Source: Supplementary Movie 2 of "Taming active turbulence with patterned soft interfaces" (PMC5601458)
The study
The authors use a cell-free active gel of short fluorescent microtubules (bovine brain tubulin), bundled by PEG and cross-linked by clusters of Drosophila kinesin-1 motors fed with ATP. The gel condenses as a thin layer, the active nematic, at a water/oil interface. They test how the kind of oil beneath affects the layer's flow.

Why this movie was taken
It shows the layer in contact with the liquid crystal 8CB in its smectic-A (SmA) phase. This oil self-assembles into circular domains of many sizes, called toroidal focal conic domains, made of concentric smectic planes. The film opens with title cards. Two confocal channels were then acquired simultaneously: left, reflection, showing the water/liquid crystal interface and its domains; right, fluorescence, showing the microtubule bundles (bright), with dark regions lacking microtubules. A clock (min:sec) is printed at lower left and reads 03:19 at the end. Scale bar 50 µm. The ATP and PEG concentrations are not stated for this movie.

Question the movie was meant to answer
How do the microtubule bundles move over time, and does their movement bear any relation to the pattern of the interface?

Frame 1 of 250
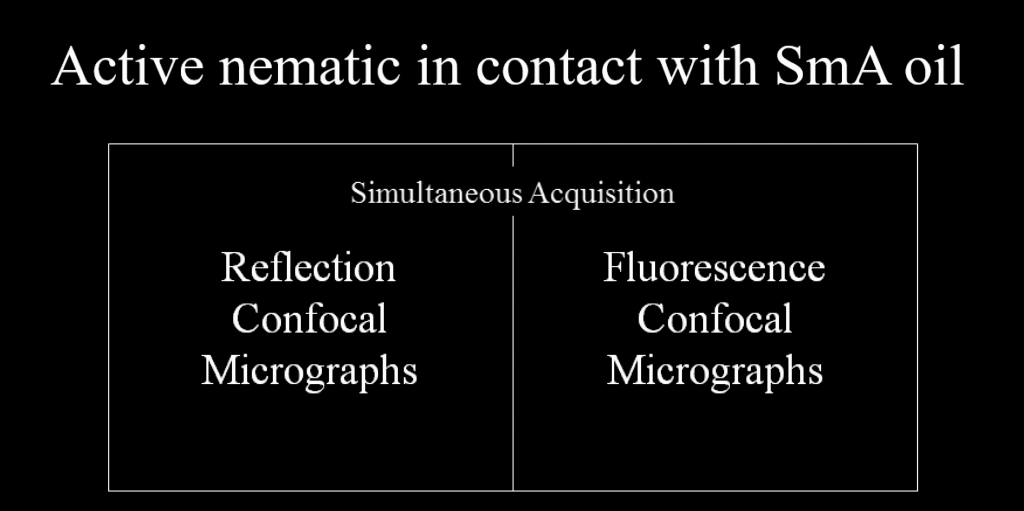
The system is a cytoskeletal gel rebuilt from purified parts, with no cell around it. Short, stabilised microtubules are pushed into bundles by PEG through depletion, and clusters of kinesin-1 bridge neighbouring filaments. Each motor spends ATP stepping toward a microtubule's plus end, so a cluster gripping two antiparallel filaments slides them apart, while parallel pairs are mostly just held together. In other work with this gel, that sliding makes bundles lengthen, buckle and break. Confined to a layer at an oil interface, the bundles align as a nematic whose extension opens filament-poor defects and drives turbulent-looking flow for as long as ATP lasts.

Motors supply the force, but the layer must also drag the fluids on either side. The experiment probes this with smectic-A 8CB, whose molecular layers slide easily over one another but resist flow across them. Its circular domains of concentric layers could therefore favour circling flow over radial flow, and bundles might follow them; that is the hypothesis, not yet an observation.

The state of the gel cannot be judged yet: this frame is a title card announcing simultaneous reflection and fluorescence confocal images, which will let bundle motion be matched to the domains beneath at the same instant.

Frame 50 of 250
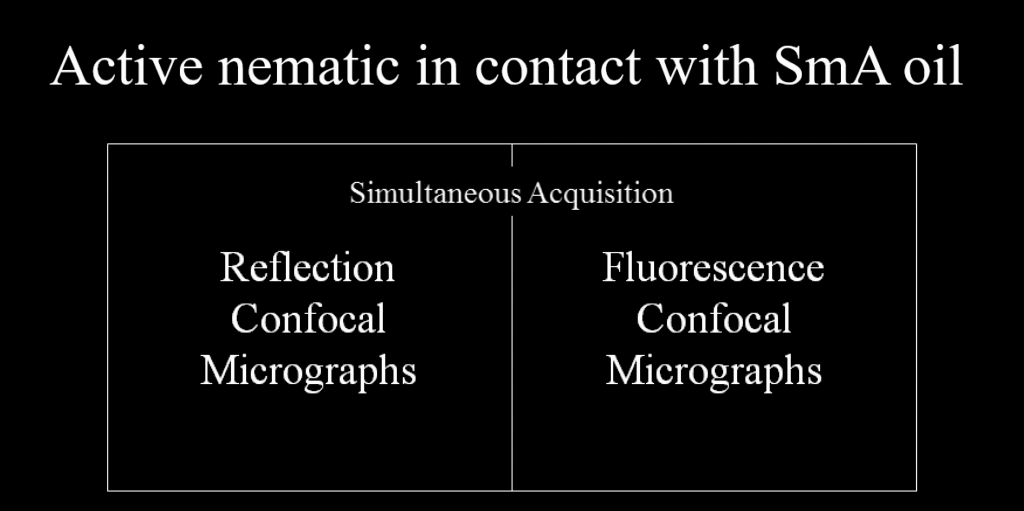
The gel is still out of view: the same title card is on screen, so these frames hold no evidence about motors, bundles or flow, and the wait says nothing about whether the layer is active or at rest. No experimental clock has appeared either, so this stretch should not be counted as time during which the gel was watched.

The hypothesis from the first note therefore stands untested. When the two channels appear, bundles steered by the smectic layers should circle within the outlines of the domains seen in reflection, with filament-poor defects recurring at the same places. If the interface has no hold on them, the bundles should instead stretch, buckle and cross domain borders freely, with defects opening anywhere.

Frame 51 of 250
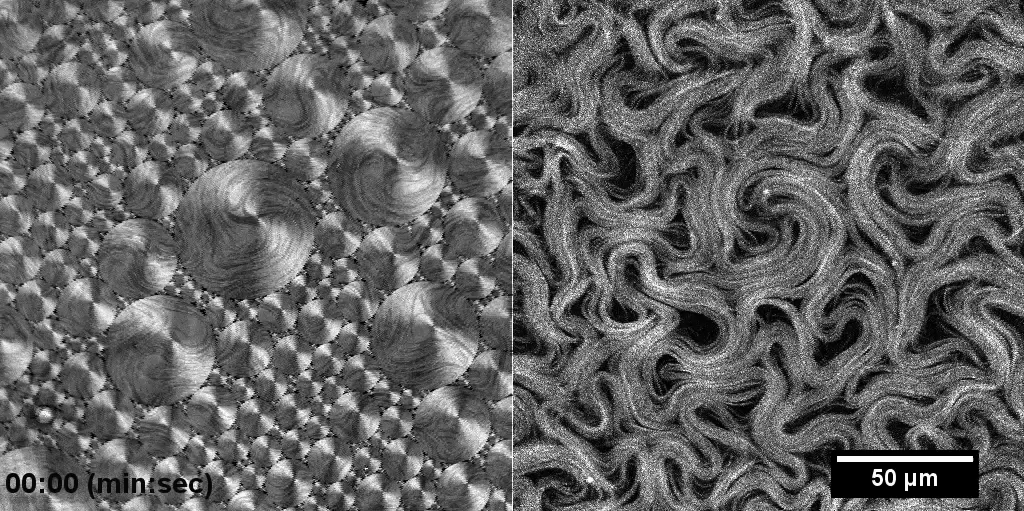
The gel is now in view as a dense nematic already folded throughout: the bundles run side by side in broad bands that bend into hairpins, and filament-poor gaps open at the bends and junctions, some crossed by thin strands. This is the texture expected when kinesin-driven extension makes aligned bundles buckle, but a single instant at 00:00 shows neither speed nor direction.

The first sign of a match with the interface is over the largest smectic domain, about 50 µm across. There the bundles curl into a spiral of about the domain's size, with gaps near its centre, whereas the bundles over the small, crowded domains mostly make shorter, tighter folds. Easy sliding along concentric layers would favour such curling, and the gaps may mark a pair of +1/2 defects held inside the disc. However, turbulent nematics also form swirls by chance, so the spiral must keep turning there to support steering.

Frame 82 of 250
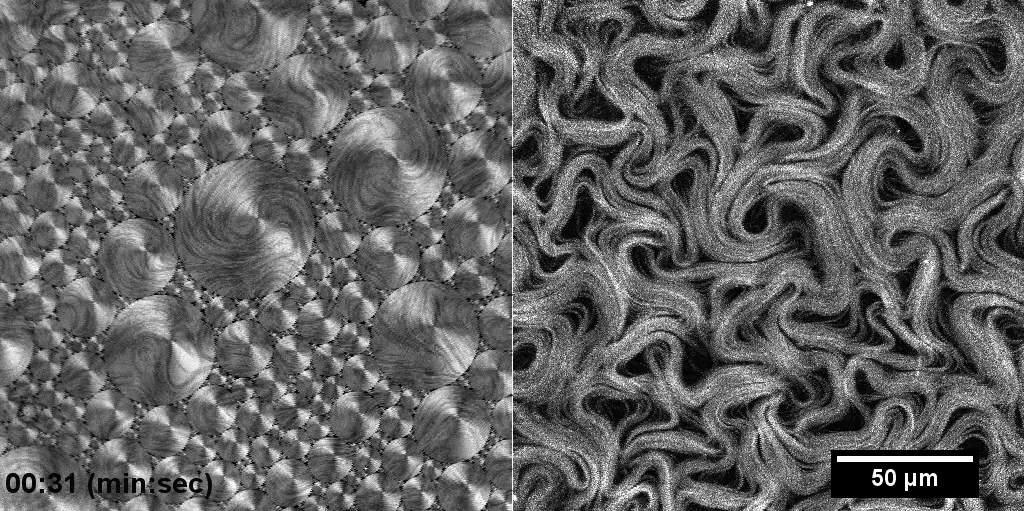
Kinesin-driven extension is remaking the whole layer within seconds: bands move at about 1 µm/s, fold into new hairpins, and open and close filament-poor gaps. The smectic domains keep their positions and sizes, so the flow is not rearranging the boundaries beneath it.

Over the largest domain, the bundles wind into a tight spiral by 00:05 and still curl there at 00:10. By 00:16 a gap has torn it open, and until 00:26 bundles bend and cross instead, before curling around a gap near the centre again at 00:31. Yet the flow there never stops circling. The bundles travel counterclockwise throughout, at about 1.5 µm/s when wound and 0.7 µm/s when torn open. Its big neighbour and the large domain nearest the clock circulate just as persistently, but clockwise. Curls also appear over two other large domains, around 00:10 and 00:21.

The layer therefore passes the test of continuous turning, although its bundle pattern does not stay wound. Probably easy sliding along the concentric layers keeps the flow circling, while continued extension bends and breaks the bundles that the flow carries. Each domain's direction looks like a spontaneous choice, since concentric rings favour neither sense.

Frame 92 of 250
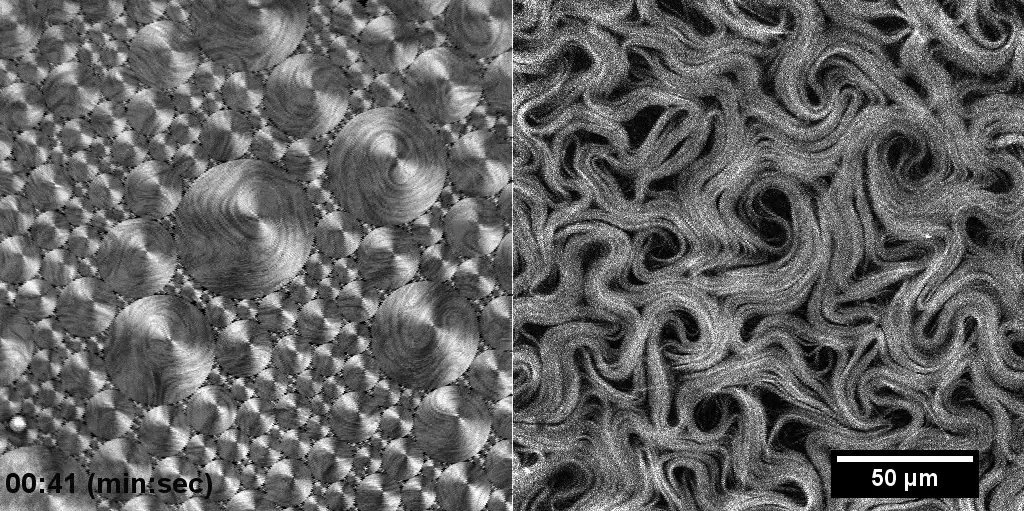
Wound swirls now sit over several large smectic domains at once, and their circulation is near its fastest so far. Over the largest domain, the bundles keep wrapping around a gap near its centre from 00:31 to 00:41, moving counterclockwise at about 1.5 µm/s, while a thin bundle curls into that gap. Over the neighbouring large domain, a fold winds into a spiral by 00:38 and becomes a nearly closed whirl around its own gap, circling clockwise at up to 2 µm/s. Curls also develop over the two large domains farther toward the clock and scale bar, though less completely.

Kinesin-driven sliding probably lengthens the bands, and easy slip along the concentric layers lets the extra length wrap around rather than cross the disc. The arcs inside the domains in reflection also change shape, and they darken where the bundles are dense, so they are traces of the overlying bundles, not fixed smectic layers. Over crowded small domains, the bundles still form short, changing folds, perhaps because each disc is too small for a whole swirl.

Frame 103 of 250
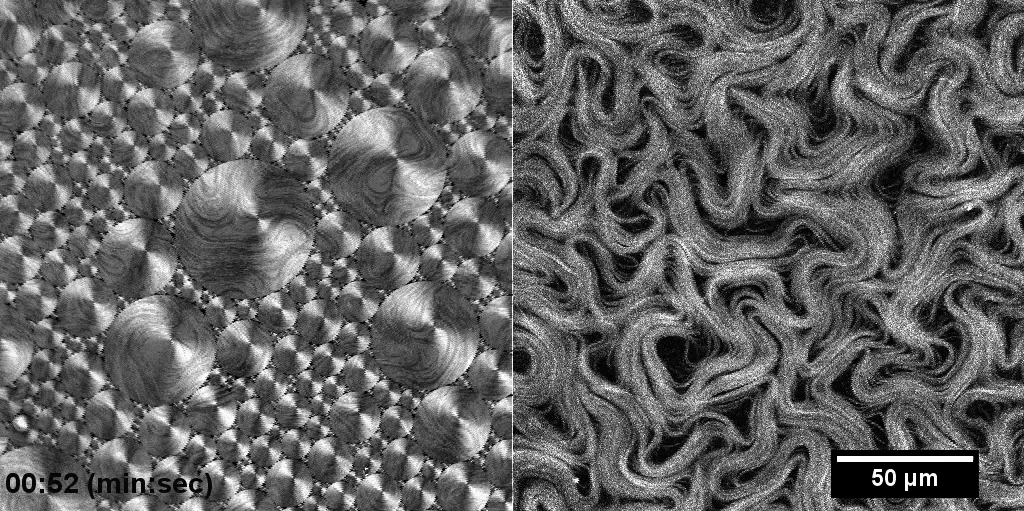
Swirls over the smectic domains wind up, hollow out and break, each on its own schedule, while the circulation beneath that changing pattern carries on. Over the largest domain, the bundles around the central gap straighten into a triangle by 00:45. The gap then flattens, and by 00:52 a band crosses the disc; the circling slows to about 0.7 µm/s but stays counterclockwise. The neighbouring whirl elongates around its gap and opens into wavy, transverse folds by 00:52. Meanwhile, over the large domain nearest the clock, a hook coils into a ring by about 00:45; its gap widens and turns angular without the whirl being lost. Over the large domain nearest the scale bar, two hairpins wrap around a pair of gaps at 00:44–00:46 and are broken up by 00:50. A smaller disc beside the largest one, about 28 µm across, turns over from clockwise to counterclockwise.

Continued kinesin-driven extension probably makes each curved band buckle radially, which breaks the pattern and slows, but does not stop, the circulation that easy slip favours. The domains themselves keep their places, and the swirls' differing phases argue against a layer-wide change such as ATP loss. Whether the pattern rewinds at the same sites is the next test of steering.

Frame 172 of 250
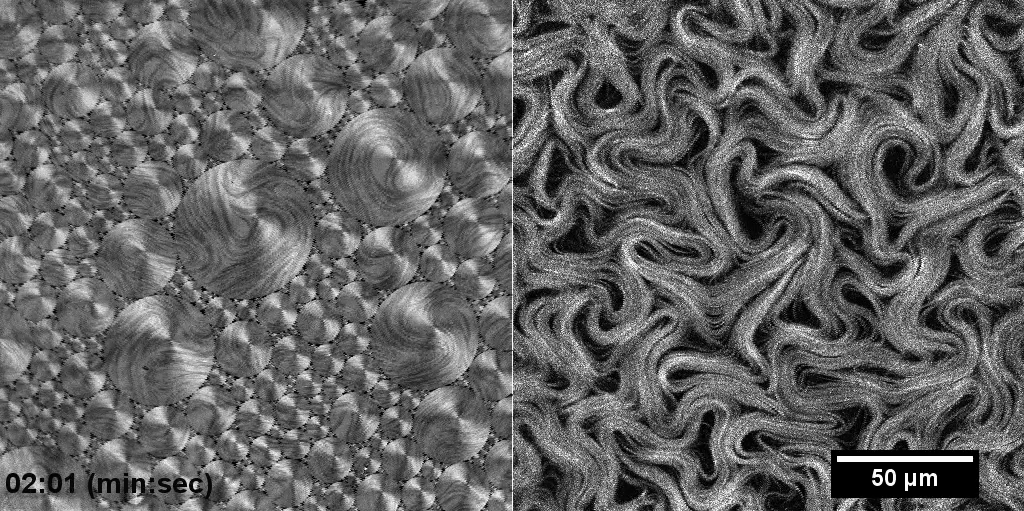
The gel passes the test set last time: swirls rewind over the same smectic domains after being broken. Over the largest disc, the bundles coil into a spiral by 00:59 and close into a whirl around a hollow core at 01:02–01:08. The core turns angular by 01:11, and folds cut across it by 01:19. The cycle then repeats: a hook at 01:34 winds into a spiral by 01:38 and a whirl at 01:42, the gap turns angular by 01:46, folds break in by 01:53, and a partial curl is back at 02:01. The neighbouring disc carries a spiral at 01:38, loses it to folds by 01:49, then regains one by 01:57. The domain nearest the clock winds a swirl at about 01:17 and coils again between about 01:42 and 01:49.

Through all of this, the flow over the five discs fully in view from 30 µm upward never reverses, while three discs of about 28 µm each change direction at least once so far. The large discs therefore probably provide a lasting bias toward circling, and small discs hold a direction less firmly. Kinesin-driven extension both feeds each swirl and destabilises it by buckling the curved bands. Remodelling at an unchanged speed two minutes in gives no sign of ATP exhaustion.

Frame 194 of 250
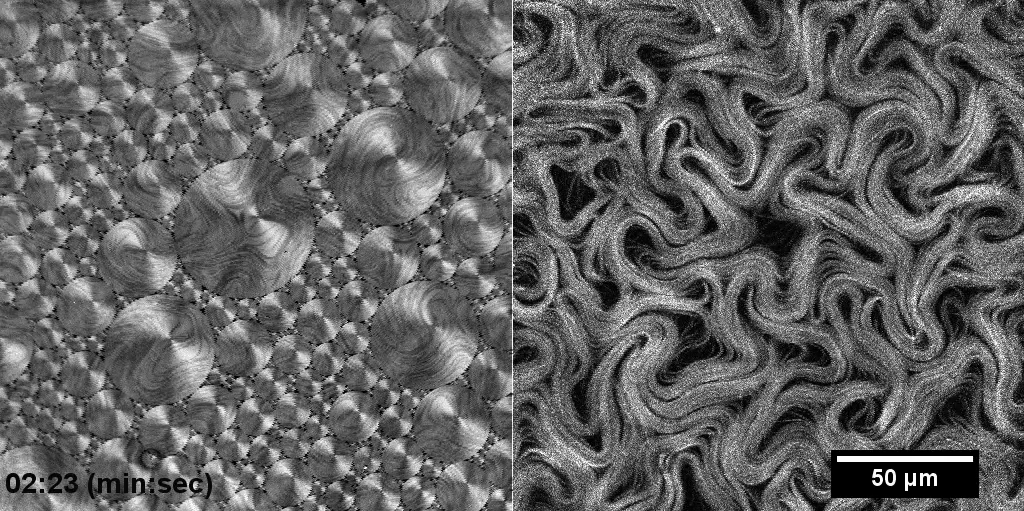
The gel repeats its wind-and-buckle sequence over the largest smectic domain, which makes the sequence look like an intrinsic instability of the swirl rather than random damage. A bundle hook coils into a spiral by 02:05–02:08 and becomes a nearly closed ring around a rounded, strand-crossed gap at 02:12. The ring loses its curvature and turns angular by 02:16, then folds push inward and shrink the gap by 02:23. Circulation follows the same course: it climbs to about 2 µm/s at 02:10, the fastest yet there, nearly stalls at 02:19, and picks up again by 02:23 in the same counterclockwise sense. Best-wound stages here have come at about 00:35, 01:06, 01:40 and 02:12, so the rhythm is close to 32 s.

Probably kinesin-driven sliding lengthens bundles that already run around the disc; hemmed in by their neighbours, they buckle radially, and each fold can create new defect pairs. A ring that closes fully would then fail most abruptly.

A smaller disc, about 30 µm across, curls its bundles at 02:08 and has an angular gap at 02:12–02:16. The largest domain's big neighbour loses its whirl but curls again by 02:23, without slowing much. These differing phases favour local steering, with no sign of fuel running out.

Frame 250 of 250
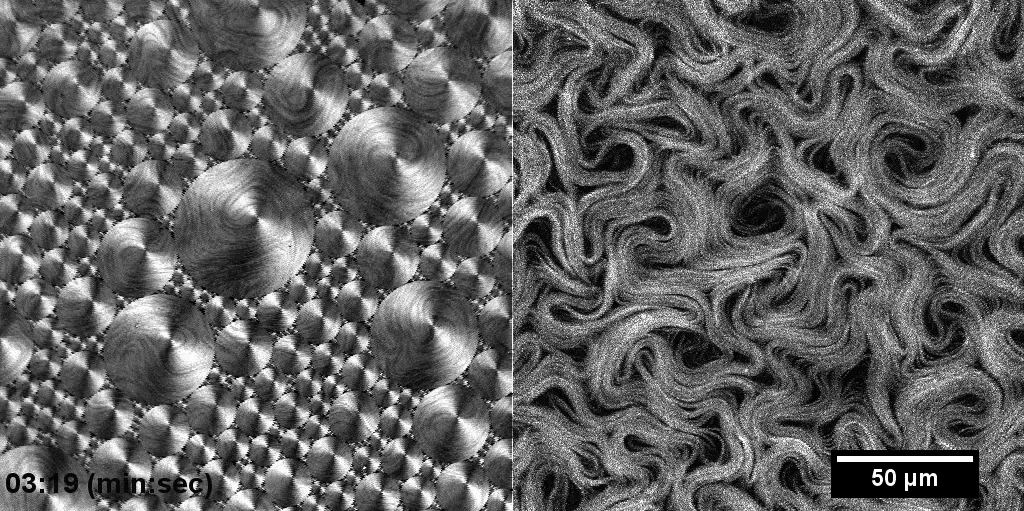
The gel ends the movie still remaking its swirls over the same smectic discs, with two more full windings over the largest. There a hook at 02:30 becomes a spiral by 02:34 and a broad closed whirl around a hollow core at 02:40–02:46. The core flattens by 02:48, and transverse folds cross the disc by 02:56. A curved fold at 03:00 then winds into a spiral by 03:04–03:07, and closes around a central gap by 03:11–03:15. At 03:19 the bundles still circle, but the gap has turned pointed on one side, probably the start of another buckle.

Roughly half a minute again separates comparable stages, and the rhythm has now lasted through the whole film. The circulation slows to about 0.7 µm/s at the collapse near 02:50 and never reverses. Probably kinesin-driven extension adds length until the ring buckles, and easy slip along the smectic layers, with flow already running around the disc, guides the reoriented bundles back.

The neighbouring disc's pattern is broken at about 03:02 and winds into a broad spiral by 03:15–03:19. Over the disc nearest the clock, the bundles ring a gap at 02:43 and then mostly fold irregularly, while still moving clockwise around it. On large discs the circling is therefore permanent over this film, and only the wound pattern comes and goes; motor activity persists to the end.

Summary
Kinesin clusters spend ATP sliding antiparallel microtubules apart, which probably lengthens the bundles until they buckle and open filament-poor defects. The smectic oil beneath probably slips easily along its concentric layers and resists radial flow, so it favours circling. From 00:00 to 03:19 the discs kept their places while the layer was remodelled within seconds at a steady average of about 1 µm/s, so the motors show no sign of running out of fuel. Over the largest disc (about 50 µm) the bundles circled counterclockwise the whole time, averaging 1.2 µm/s, but their pattern wound up and broke repeatedly. After an early spiral, they were wrapped around a central gap at 00:31–00:41 and crossed the disc by 00:52. Whirls were rebuilt at about 01:02–01:08, 01:42, 02:12, 02:40–02:46 and 03:11–03:15, and each later turned angular, pointed or folded. The circulation nearly stalled once, at 02:19, without reversing. Other large discs also circled throughout, some the opposite way, and wound and broke their swirls at other times.

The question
The bundles extend, bend, wind up and buckle continuously, and their motion is clearly related to the interface. Flow circles in one fixed direction over each of the five discs fully in view from 30 to 51 µm across, at 0.8–1.2 µm/s on average, and fades toward each border. Bundles there lie along the rings more than across them, and the disc centres are poorer in bundles, whereas elsewhere they show no such preference. Frames 51, 92, 183 and 214 show the swirls best. Frames 103 and 172 show the limit, since the wound pattern is crossed or only partial while the flow still circles. In the study's film of a layer on isotropic oil, places of the same size show no such fixed circulation, though its texture is coarser and its activity may differ. The spatial match is thus not explained by chance. The mechanism is only partly answered, because anisotropic slip is inferred, not measured.

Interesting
First, whirls over the largest disc wind and buckle about every 31 s, for some six cycles; other discs are less regular and out of step. This could be an intrinsic bend instability whose timing is set by motor activity and disc size; kinesin-driven bend instability is known in related microtubule fluids (PMC10165807). Confidence is fairly high for the rhythm on this disc, moderate for the cause. Tracking bundle angle over many discs at several ATP concentrations would test it.

Second, each large disc keeps its handedness for the whole film, even while its bundles look irregularly folded: the largest turns counterclockwise, its big neighbour and the disc nearest the clock clockwise. The discs' rings favour neither sense, so the direction is probably chosen once and then maintained by the flow itself, perhaps with help from neighbouring swirls. Confidence is high for the persistence, low for the coupling. Stopping and restarting the motors would show whether each disc picks its direction afresh.

Third, three discs about 28 µm across reversed direction during the film, whereas none from 30 µm up did, and smaller ones mostly carry short folds. A disc may need to exceed the gel's natural defect spacing to hold a swirl. In a model of this gel, the buckling length shrinks as activity rises (PMC10321743), so more ATP should let smaller discs hold a direction. Confidence is moderate, because few discs were in view. Varying ATP and scoring reversals against disc diameter would test it.

